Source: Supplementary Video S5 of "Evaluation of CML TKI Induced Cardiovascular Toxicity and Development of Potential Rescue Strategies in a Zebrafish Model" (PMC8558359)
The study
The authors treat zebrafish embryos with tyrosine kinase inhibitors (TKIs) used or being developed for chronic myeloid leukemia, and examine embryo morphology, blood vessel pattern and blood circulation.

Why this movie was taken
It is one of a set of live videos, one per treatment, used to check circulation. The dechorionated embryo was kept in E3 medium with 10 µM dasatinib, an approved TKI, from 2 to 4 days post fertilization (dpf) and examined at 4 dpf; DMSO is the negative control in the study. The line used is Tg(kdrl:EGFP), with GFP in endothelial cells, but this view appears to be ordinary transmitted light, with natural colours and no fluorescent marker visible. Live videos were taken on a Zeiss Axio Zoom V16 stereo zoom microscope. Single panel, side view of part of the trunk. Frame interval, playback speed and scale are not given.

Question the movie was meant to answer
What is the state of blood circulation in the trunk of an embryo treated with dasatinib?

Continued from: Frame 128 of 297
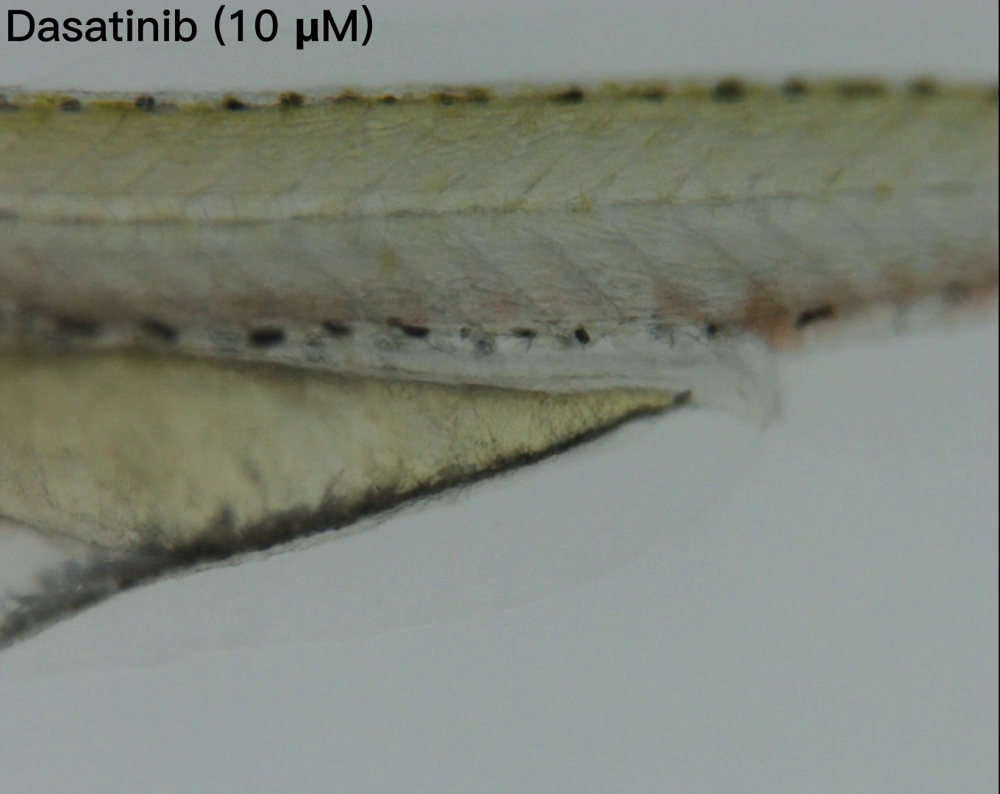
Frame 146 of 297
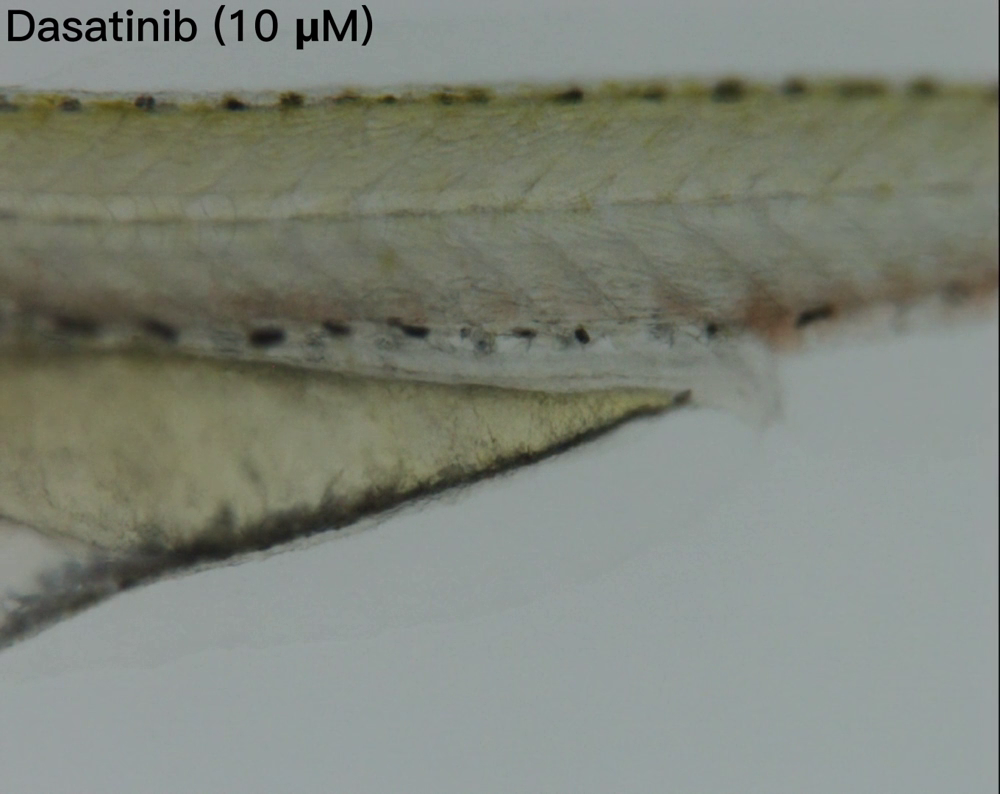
The trunk circulation did not visibly change. Erythrocytes keep the same patches above the gut and the same pool behind the vent, and no cell group travels along the vein.

The aorta is the more telling vessel. In the study's DMSO video it is a continuous band of blood just under the notochord with cells streaming tailward; here that level has no more haemoglobin tint than the muscle around it. An artery empty of red cells beside blood-holding veins is what weak pumping would give, because the elastic artery drains and narrows while cells collect in the slack veins. An obstruction upstream could look the same. The absence of a separate surge at each beat adds little, since individual beats are not clearly resolved in the DMSO video either.

A faint tinge along the upper yolk fades as the gut wave passes: its shading has moved roughly one muscle segment tailward since the start, so this is gut movement, not blood passing.

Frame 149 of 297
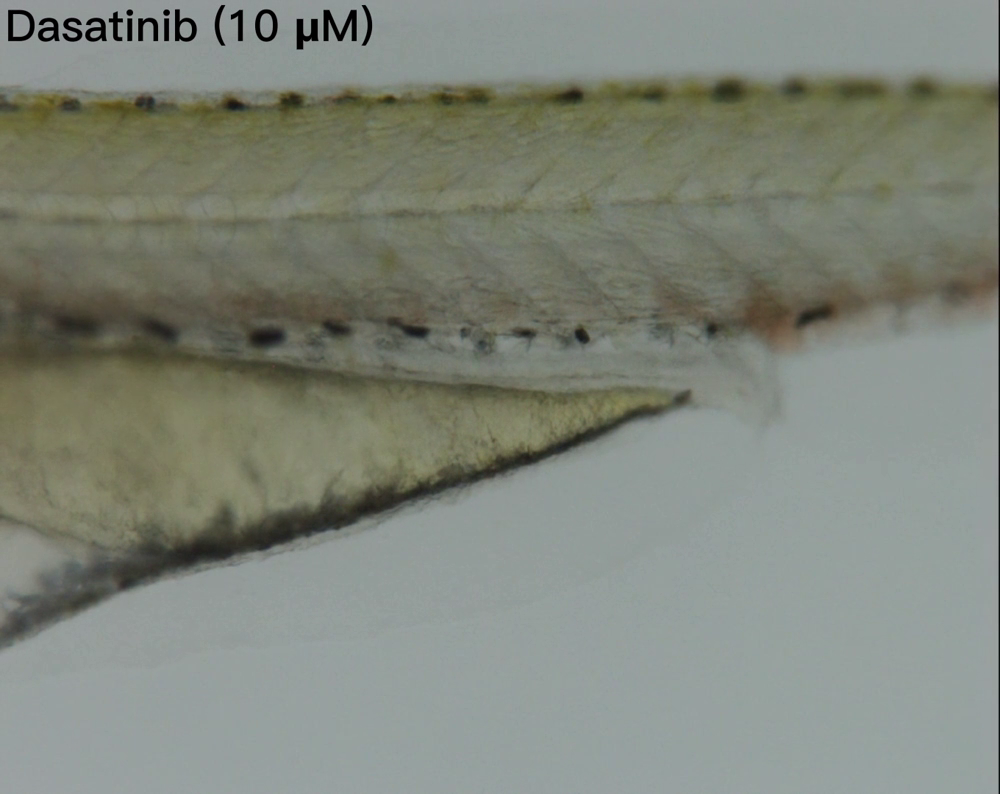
The trunk circulation did not visibly change. Across these consecutive frames, the erythrocytes above the gut and in the pool behind the vent keep their distribution, and no cell group steps along the vein even at the movie's shortest interval. The patches above the gut look slightly paler at the end, but the tint varies this much between neighbouring frames, so this is not cells leaving.

In the study's DMSO video the venous pattern moves about a tenth of a muscle segment per frame, so normal flow would show even over a few frames. This argues against a stream, though creeping cells would barely shift in so short a time. So brief an interval may also fall within a single heartbeat, so it adds nothing about the pulse.

The gut wave is too slow to show a step between neighbouring frames; it becomes clear only when moments tens of frames apart are compared.

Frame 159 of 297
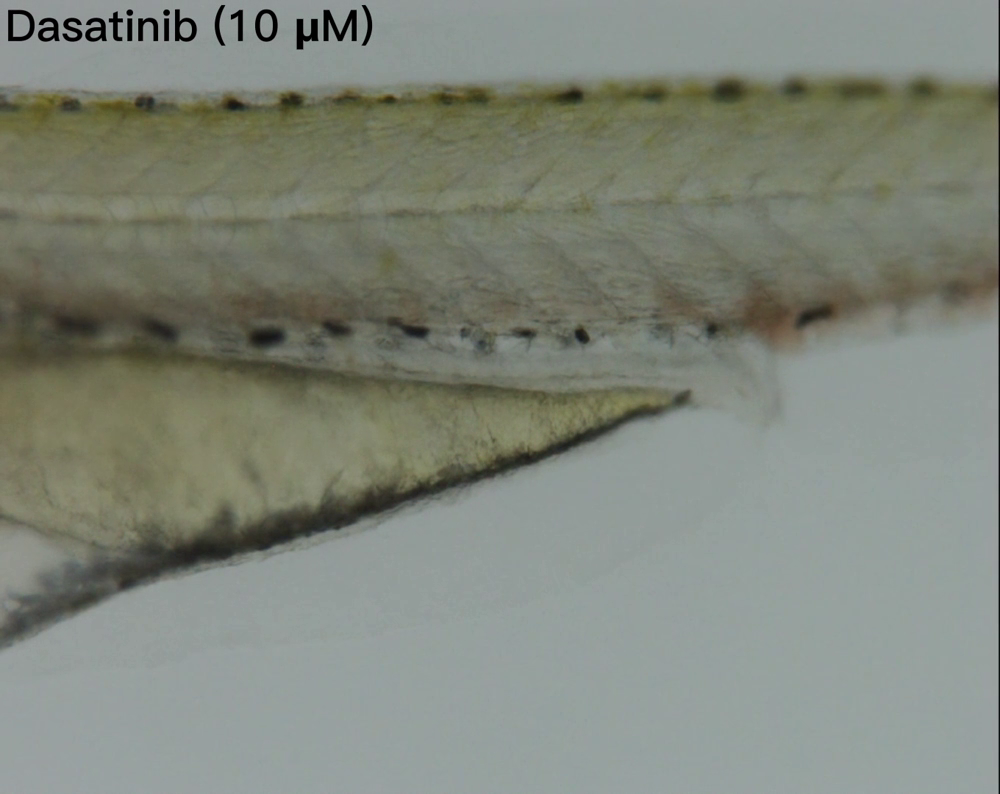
The trunk circulation did not visibly change. Erythrocytes above the gut and behind the vent keep their distribution, and no cell group passes along the vein, so the blood is still best read as nearly stationary.

A faint curved edge running headward from the vent, below the yolk extension, is probably the margin of the preanal fin fold, a thin double sheet of skin. Part of what looks like clear medium there is therefore likely tissue. At this age the fold normally has no blood vessels and exchanges gases and solutes by diffusion, so its lack of red cells says nothing about the drug's effect on vessels. Its edge fades in and out without shifting, as expected for a barely contrasted membrane, so this is not fin movement.

The vent holds still. Further headward the gut wave goes on, and a dark streak low in the yolk beneath it has edged headward, as if the bulge above were displacing soft yolk.

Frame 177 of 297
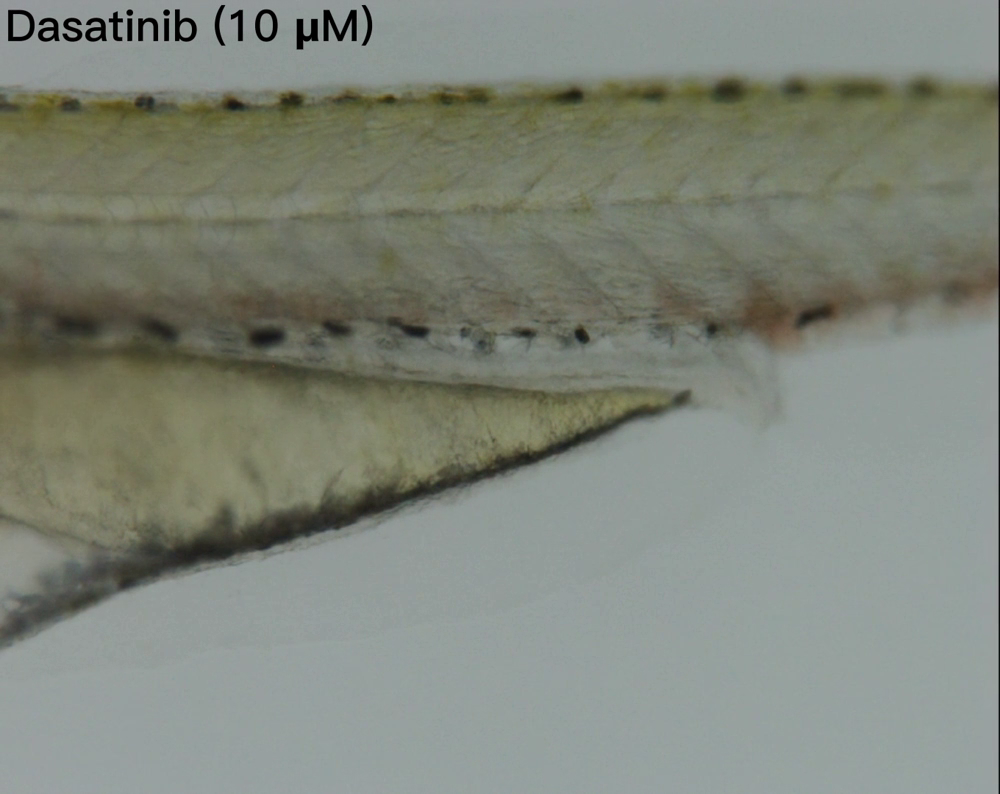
The gut wave has now travelled more than one muscle segment tailward along the top of the yolk. It accounts for the largest change between moments, which falls over the upper yolk just under the gut: the margin has risen where the wave began and bulges down ahead of it. The blood vessels beside it change no more than the medium, so the circulation did not visibly change. Erythrocytes above the gut and behind the vent keep their distribution.

The surface of the yolk also shows no moving red cells. In zebrafish of this age, the subintestinal vessels drape over the upper flank of the yolk and carry blood from the gut region toward the liver, but most of that network lies further headward. Its apparent absence here could therefore reflect position or sparse cells, and it does not show that dasatinib has removed these vessels. The space beneath the yolk stays unchanged.

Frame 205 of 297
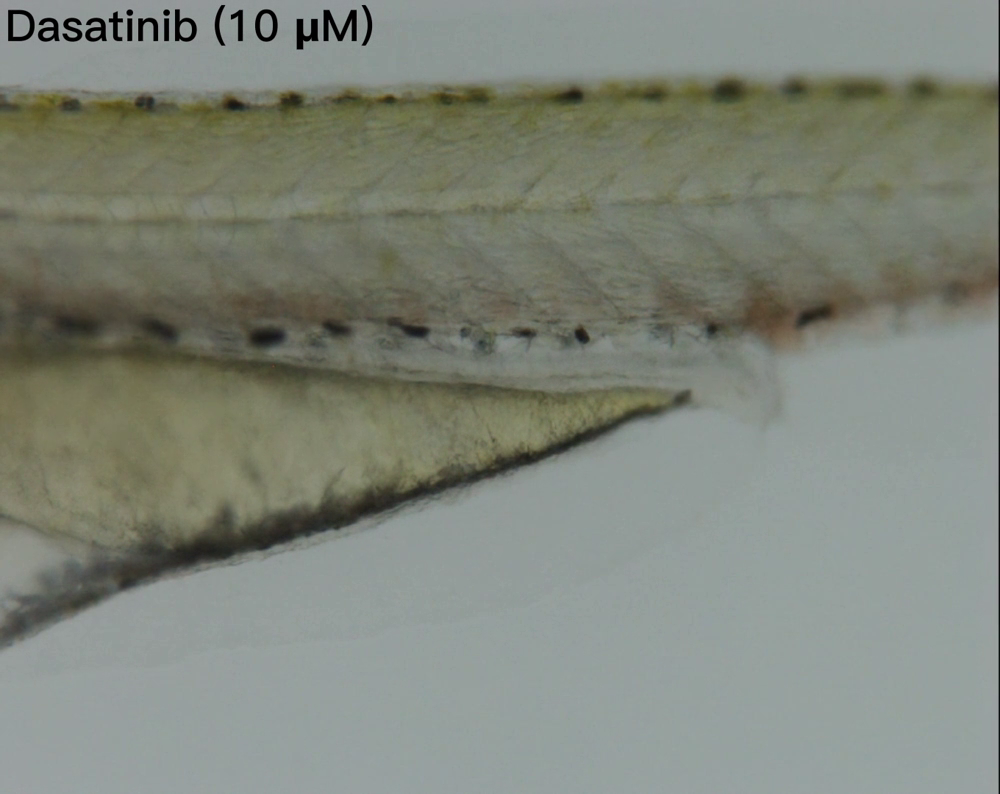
The gut is still contracting slowly while the blood stays put. The bulge has moved further tailward along the upper yolk, and the stretch it has left behind is beginning to ease back. Other 4 dpf zebrafish make weak, regular tailward gut movements about 1.4 times a minute [PMC8821699], and a short clip could catch one such wave. Its presence shows that gut smooth muscle still works after two days in dasatinib, though one wave cannot tell whether its rate or strength is normal.

The contrast with the vessels is useful. Erythrocytes above the gut and in the pool behind the vent keep their distribution, and no cell group passes along the vein. A movement as slow as the gut wave is recorded clearly, so cells creeping past at that speed should show too; the failure to see blood move is not simply a matter of a frozen or blurred recording.

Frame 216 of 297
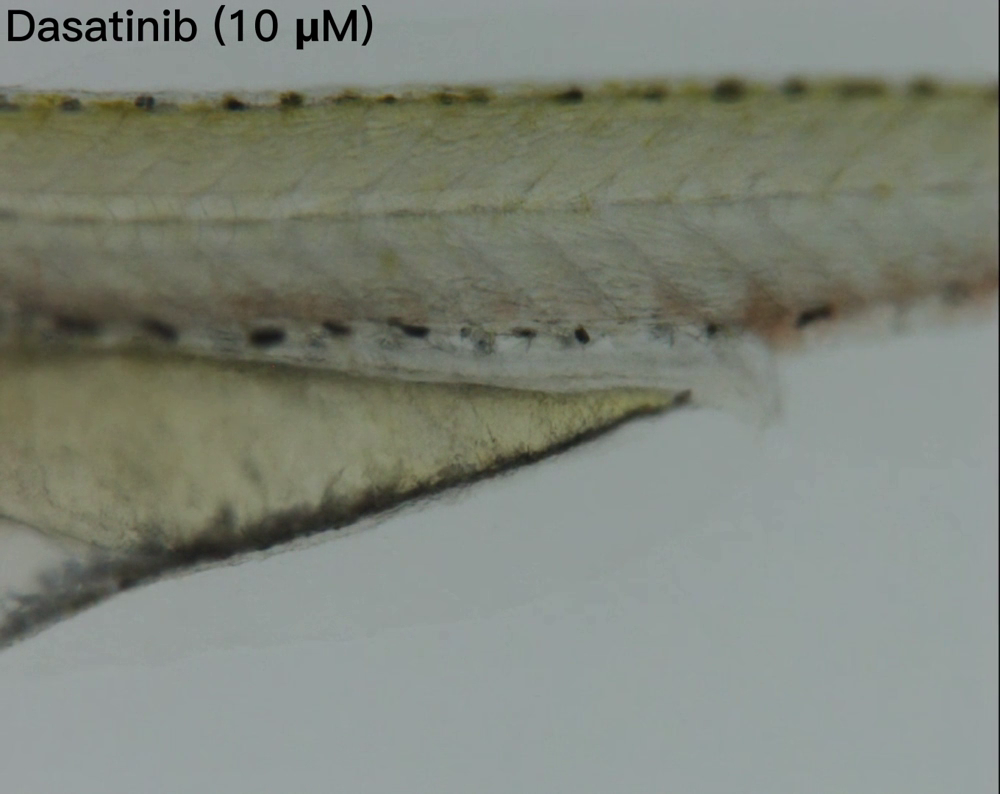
The trunk circulation did not visibly change. Erythrocytes in the pool behind the vent and in the thinner band running tailward keep their arrangement around the melanophore there, and no cell group passes along the vein. The edge of the probable preanal fin fold becomes hard to see, but image compression smooths such faint contrast, so this is not tissue loss or movement.

The trunk muscle has not twitched in any stretch examined so far, unlike the gut, which is still moving. Zebrafish at 4 dpf can swim but often rest for seconds at a time, and they are commonly anaesthetised for imaging, so this stillness is not evidence that dasatinib harms nerve or muscle. Whether an anaesthetic was used is not stated. If it was, it could also slow the heart. The study's DMSO and bosutinib larvae keep brisk flow in their own videos, so a shared imaging routine would not by itself stop the blood, provided they were handled alike.

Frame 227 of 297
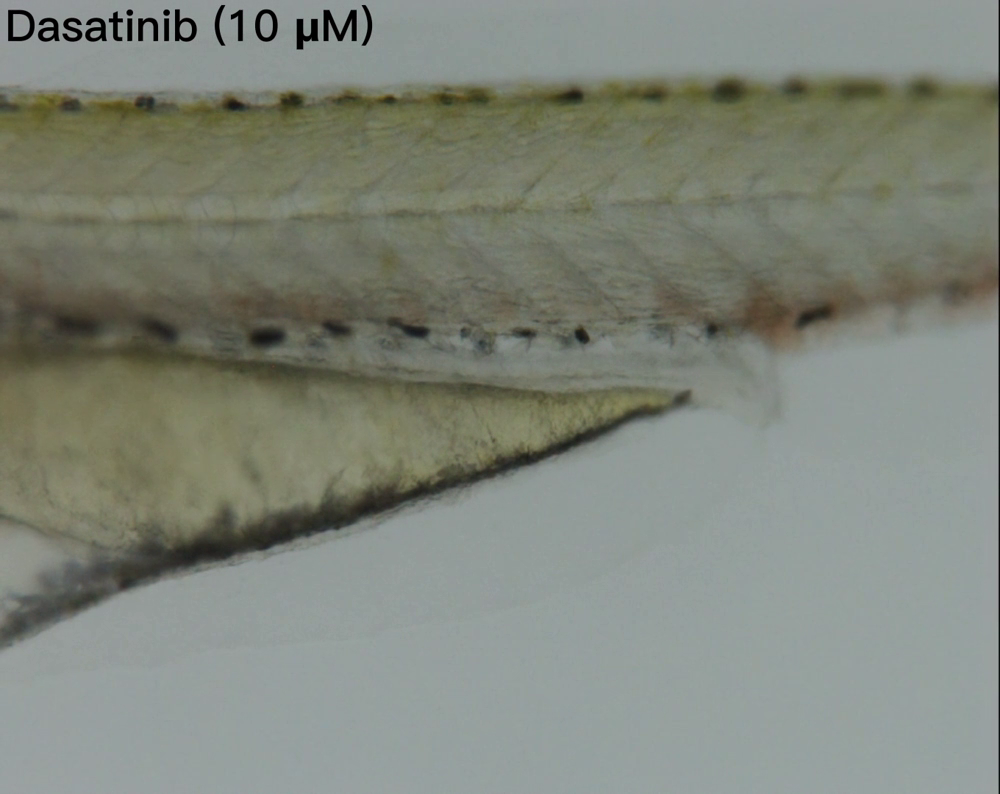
The trunk circulation did not visibly change. Erythrocytes above the gut and behind the vent keep their distribution, with no cell group passing along the vein. The edge of the probable preanal fin fold is faintly visible again in its earlier place, which supports my reading that it had not moved.

The red cells show that this embryo made blood, but not that it still circulates. In zebrafish, primitive erythrocytes form within the trunk and enter circulation at about one day, well before dasatinib was added at 2 dpf, and they can persist for days. Cells seen here could therefore have reached these vessels before the drug acted and stayed, collecting on the venous side, once flow failed.

Under the gut, the upper yolk where the wave began is easing back headward while the bulge lies further tailward, as expected of a contraction that relaxes behind its front.

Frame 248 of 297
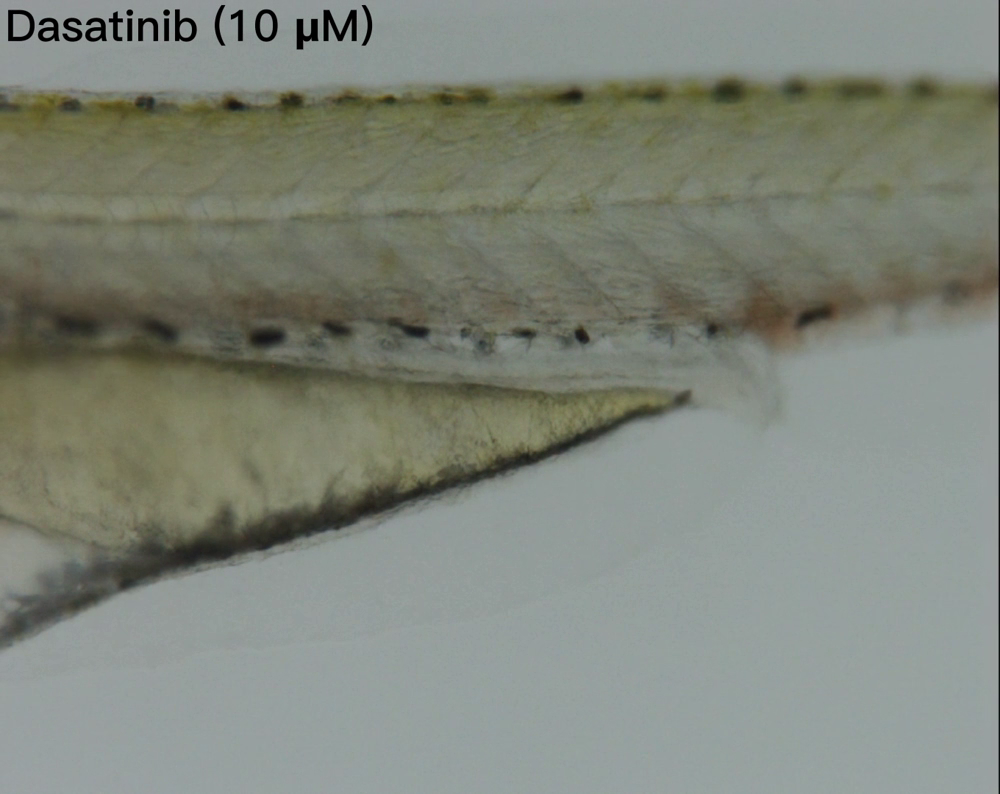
The trunk circulation did not visibly change. Erythrocytes above the gut and behind the vent keep their distribution, and no cell group passes along the vein. The slight tint changes above the gut reverse between frames.

If the cells are stationary, clumping or clotting is one possible cause. Zebrafish embryos exposed to dasatinib in another study showed blood aggregates along with oedema and lack of circulation [PMC8781212]. Aggregates may be the result of halted flow rather than its cause, because red cells settle and clump in still blood. SRC-family kinases help activate platelets, and in patients dasatinib weakens platelet aggregation and can cause bleeding, so a platelet-driven clot is not the first expectation. Clotting driven by fibrin could still occur in slow blood, and this view shows neither thrombocytes nor fibrin. The continuous patch of still cells and the empty-looking aorta are as easily explained by weak pumping.

The gut wave has now moved about two muscle segments along the yolk since the start.

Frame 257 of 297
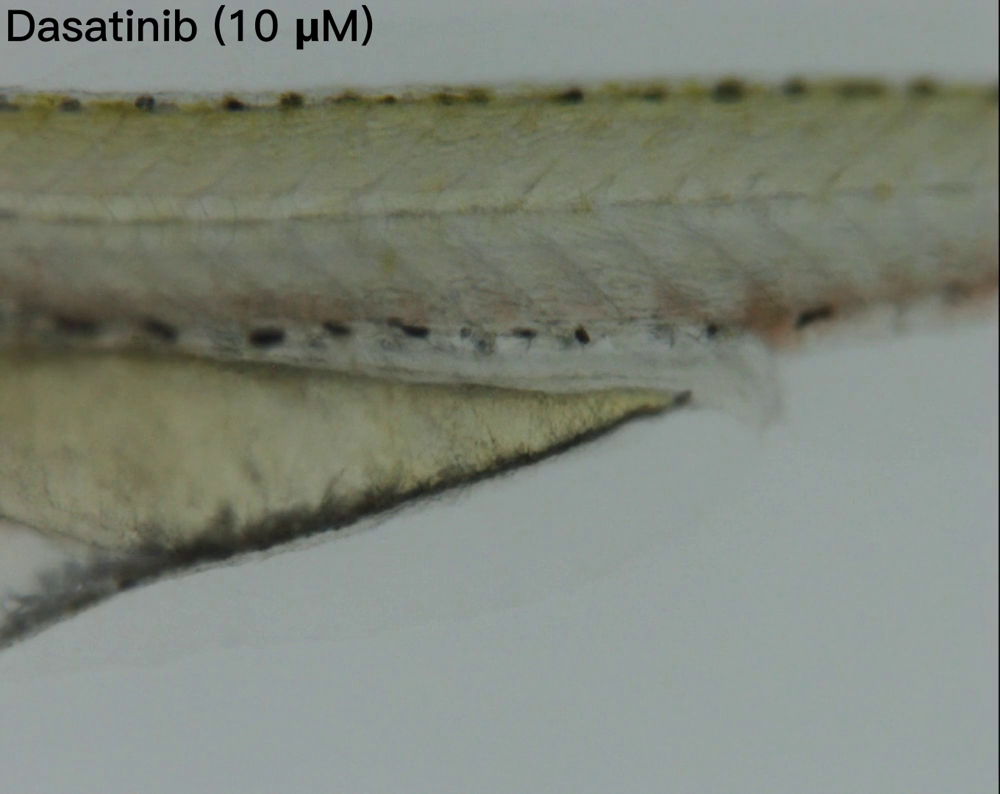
The trunk circulation did not visibly change. Erythrocytes above the gut and behind the vent keep their distribution, and no cell group passes along the vein. The largest differences again lie over the upper yolk, where the gut wave is easing back behind its front.

The deep yolk could be linked to weak flow, though this is a guess. In zebrafish, the yolk syncytial layer packages yolk lipid into lipoproteins, which the blood then carries to the tissues. Failed circulation over two days could therefore leave more yolk unused. The yolk extension here is several times deeper than at the same distance from the vent in the study's DMSO larva. A bosutinib-treated larva in the same study also has a deepened yolk extension yet keeps brisk flow, so failed circulation is not needed; developmental delay or a direct drug effect on the yolk layer would look similar. Yolk is used up over hours to days, so this clip says nothing about the rate.

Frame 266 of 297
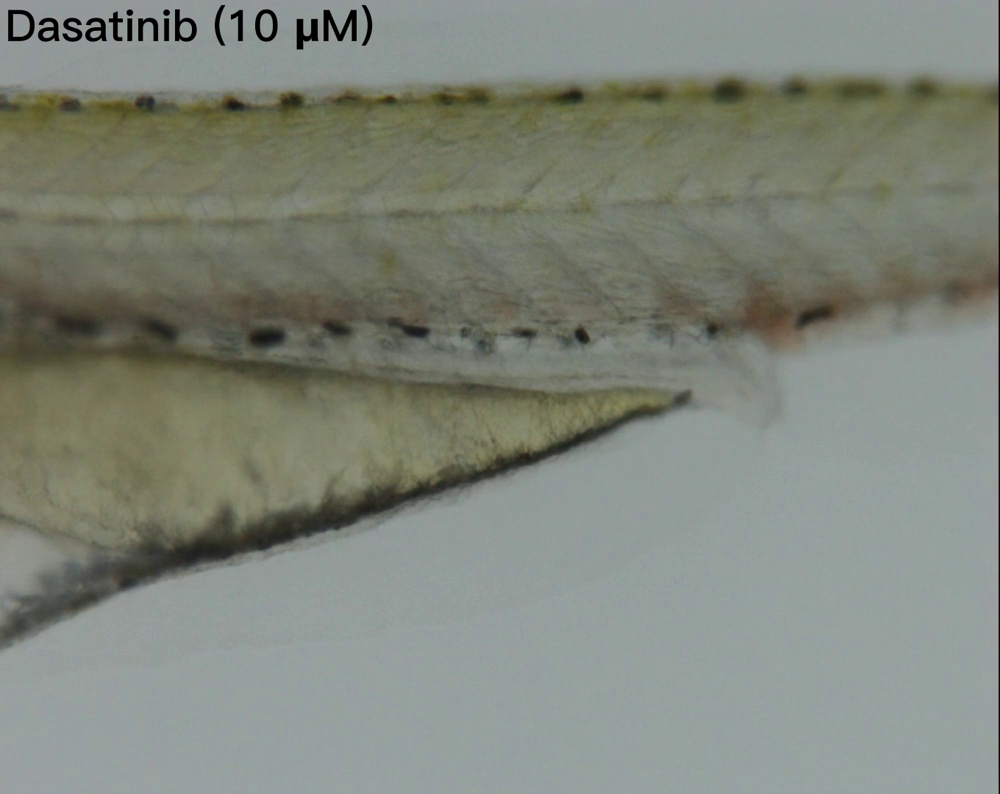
The trunk circulation did not visibly change. Erythrocytes above the gut and behind the vent keep their distribution, and no cell group passes along the vein, so the blood is still best read as nearly stationary. The gut wave slows, with little further change along the upper yolk.

The melanophores above the gut and along the ventral yolk margin also keep their shape and place. Dasatinib inhibits KIT as well as ABL and SRC-family kinases, and zebrafish melanophores need a KIT receptor to migrate before 2 dpf and later to survive. Their presence does not show that the drug missed this target, because the migration is largely over by 2 dpf, when treatment began, and in kit mutants the cells begin to die only after 4 dpf [PMC1781495]. The pigment therefore cannot gauge how strongly the drug acted on the vessels.

